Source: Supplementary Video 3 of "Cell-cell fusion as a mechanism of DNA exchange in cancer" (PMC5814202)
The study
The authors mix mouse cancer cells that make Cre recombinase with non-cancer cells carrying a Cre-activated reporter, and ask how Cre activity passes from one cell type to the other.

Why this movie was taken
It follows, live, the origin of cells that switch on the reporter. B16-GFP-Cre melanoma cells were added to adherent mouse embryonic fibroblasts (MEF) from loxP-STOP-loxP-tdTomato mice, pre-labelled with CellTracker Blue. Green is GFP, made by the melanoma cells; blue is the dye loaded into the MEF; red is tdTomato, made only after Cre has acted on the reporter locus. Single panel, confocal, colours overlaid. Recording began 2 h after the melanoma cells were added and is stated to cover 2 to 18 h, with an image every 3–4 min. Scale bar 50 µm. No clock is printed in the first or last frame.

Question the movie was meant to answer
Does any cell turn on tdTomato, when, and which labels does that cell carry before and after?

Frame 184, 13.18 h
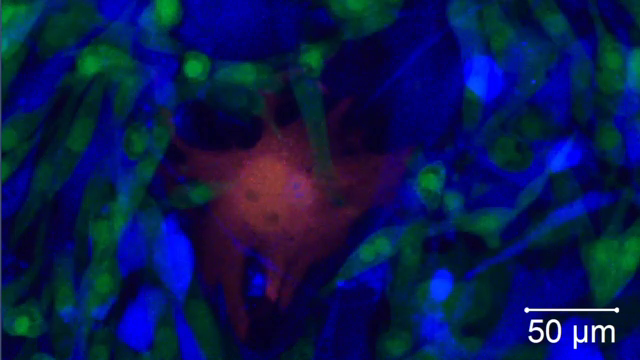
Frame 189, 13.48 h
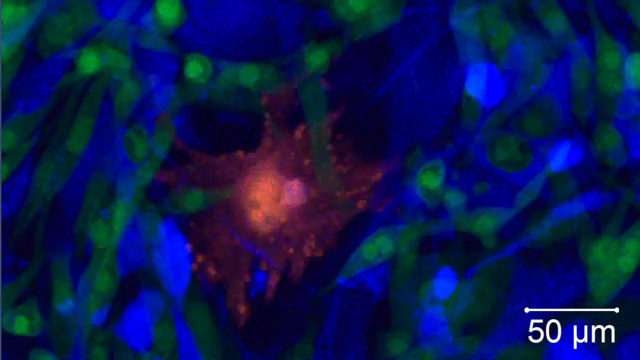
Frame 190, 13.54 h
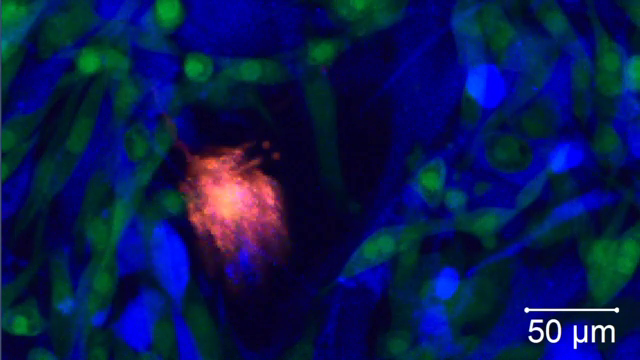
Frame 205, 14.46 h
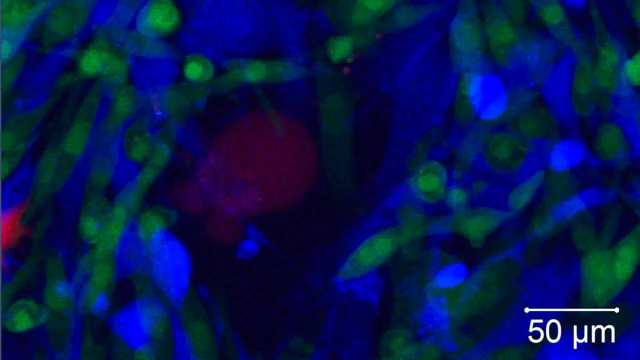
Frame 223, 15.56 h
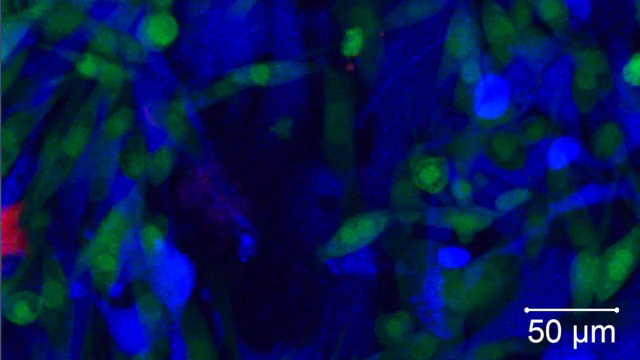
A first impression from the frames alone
GFP disappears from the dying cell before tdTomato. At 14.34 h the rounded cell contains tdTomato with clear GFP over its GFP-richer area. At 14.46 h the swollen balloon and its blisters still hold tdTomato evenly, but GFP is no longer visible. Swelling should dilute both soluble proteins alike. GFP (about 27 kDa) may leave sooner than tandem-dimer tdTomato (about 54 kDa) through membrane lesions of limited size. Alternatively, acidification may quench GFP while sparing the more acid-tolerant tdTomato. This could reveal graded permeabilisation before full rupture. It also means that a dying hybrid can briefly look tdTomato-only, which would be misread as Cre transfer without fusion. The red channel looks saturated in the sphere, so the true ratio change is uncertain.

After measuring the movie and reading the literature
A bursting hybrid cell loses green before red
In the single bursting fused cell seen in these movies, green protein faded to background about one or two frames (several minutes) before the larger red protein did; faster leakage of the smaller protein is the simplest reason, but the cause was not tested.

One cell is at issue: a large binucleate hybrid with GFP and tdTomato, the only lysing red cell in five movies (1 of 1). What caused the order of loss could not be tested, because there are no raw data, viability dye or pH probe.

The cell retracts at frame 189, rounds up, and at 203-204 swells into a balloon with blisters. The first reader was right that it becomes red-only. Frame 204, missing from the stills, shows GFP present but reduced. Against the flat, unsaturated cell before death, summed green-to-red falls from 0.40 to 0.23 at 204 and about 0.02 at 205.

Two artefacts had to be faced. First, the display threshold: the cell's own pre-death curve predicts green of 13.1 (10th percentile 9.9) for the core's red level at 205, and 1.6 is seen. Second, the channels may have been read at different times; a full-frame green lag would still leave 7.0 (4.8) in the core. Neither explains the main balloon at 205. Both limit the claim: the small blister and frame 206 cannot exclude lag, frames after 206 are too dim to test, and clipping means the true ratio loss may be only about 2.3-fold, or 1.4-fold from 204 to 205. Red and green outlines at 204 do not coincide. Neighbouring cells and field position are steady, but two detached fragments disappear at the same moment.

The best reading is leakage in terminal permeabilisation, with the smaller protein leaving sooner. That content is lost is seen: from 205 to 206 red halves at constant balloon area. That size sets the order is inferred. GFP quenching is less likely, since GFP stayed bright during shrinkage, and retention of tdTomato may contribute, since a faint red-blue residue persists.

File order and content indicate this is Supplementary Video 4, 18-40 h. The paper mentions the death; I found no mention of the order of protein loss in the passages read. Its Figure 3 flow data are gated on live events.

The nearest paper already ascribes GFP loss at the end of cell death to leakage through a perforated membrane. Size-graded release is known in MEF secondary necrosis, while pyroptotic release showed no size selectivity. What remains new is one cell in which GFP goes before tdTomato: a small example of a familiar process, and a caution for judging single images without a viability dye.

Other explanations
1. Display threshold alone (about 0.07). For: the 204 fit has a negative intercept. Against: the pre-death curve, through the same display, predicts 10-13 where 1.6 is seen. It does exaggerate the size of the effect.

2. Channels read at different times in the z-stack (about 0.08, alone or with clipping). For: at 204 the green half-height edge is at 24-29 px, red at 33-42 px; the small blister and frame 206 cannot exclude a one-frame lag. Against: with a full-frame lag the core and distal balloon at 205 should still read 4.5-7.0, not 1.6; and a smaller green outline on an expanding balloon suggests green was read earlier, not later.

3. Acid or chemical quenching, or proteolysis, of GFP (about 0.15). For: GFP is more acid-sensitive than tdTomato (established). Against: GFP stays bright through shrinkage, 190-203, and a leaking cell should move toward medium pH (inference). No pH probe, so open.

4. tdTomato held by binding or aggregation (about 0.15). For: a faint red-blue residue lasts to frame 263. Against: most red leaves from a smooth balloon.

5. Bleaching, focus or field change (about 0.02). Neighbours and position are steady. Two detached fragments also vanish in both colours between 204 and 205, so a local disturbance at that moment is not excluded.

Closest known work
Nearest: PMC6100089 (opened, passages). It says GFP signal is lost at the endpoint of death through leakage, loss and degradation after membrane perforation, and differs little between live and apoptotic cells. Same: GFP kept while the membrane is whole, lost on perforation. Differs: one protein, toxin-treated A549. Left as new: only the order, GFP before tdTomato, in one hybrid cell.

PMC10657445 (opened, passages): in secondary necrosis NINJ1-deficient MEFs release less LDH but take up Sytox normally. Same: size-graded permeability, in MEFs. Differs: population assays.

PMC10611922 (opened, passages): proteins of 5-20, 20-40, 40-70 and 70-200 kDa are released together in pyroptosis. This counts against a general size rule.

PMC5752838 (opened, passages): secondary necrosis through DFNA5 pores; GSDMD pores pass molecules up to about 10 nm, which both proteins would fit (inference).

PMC5814202 (source, opened): reports the death only.

No report of GFP leaving before tdTomato found in 9 title-and-abstract searches, which is weak evidence of absence.

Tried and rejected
Additivity over green processes beneath the balloon: little added green even at 204, when GFP was present elsewhere, because neighbours move, so uninformative. Frames 190-203 as reference: red saturated. Second lysis in other movies: none. Detached fragments: both colours vanish between frames, no order. Left-edge red cell: stays red, no lysis. Frames 207 onward: expected green too near floor to test. My first draft said red outlasts green by about five frames; only two frames (205-206) are testable, so this was narrowed.

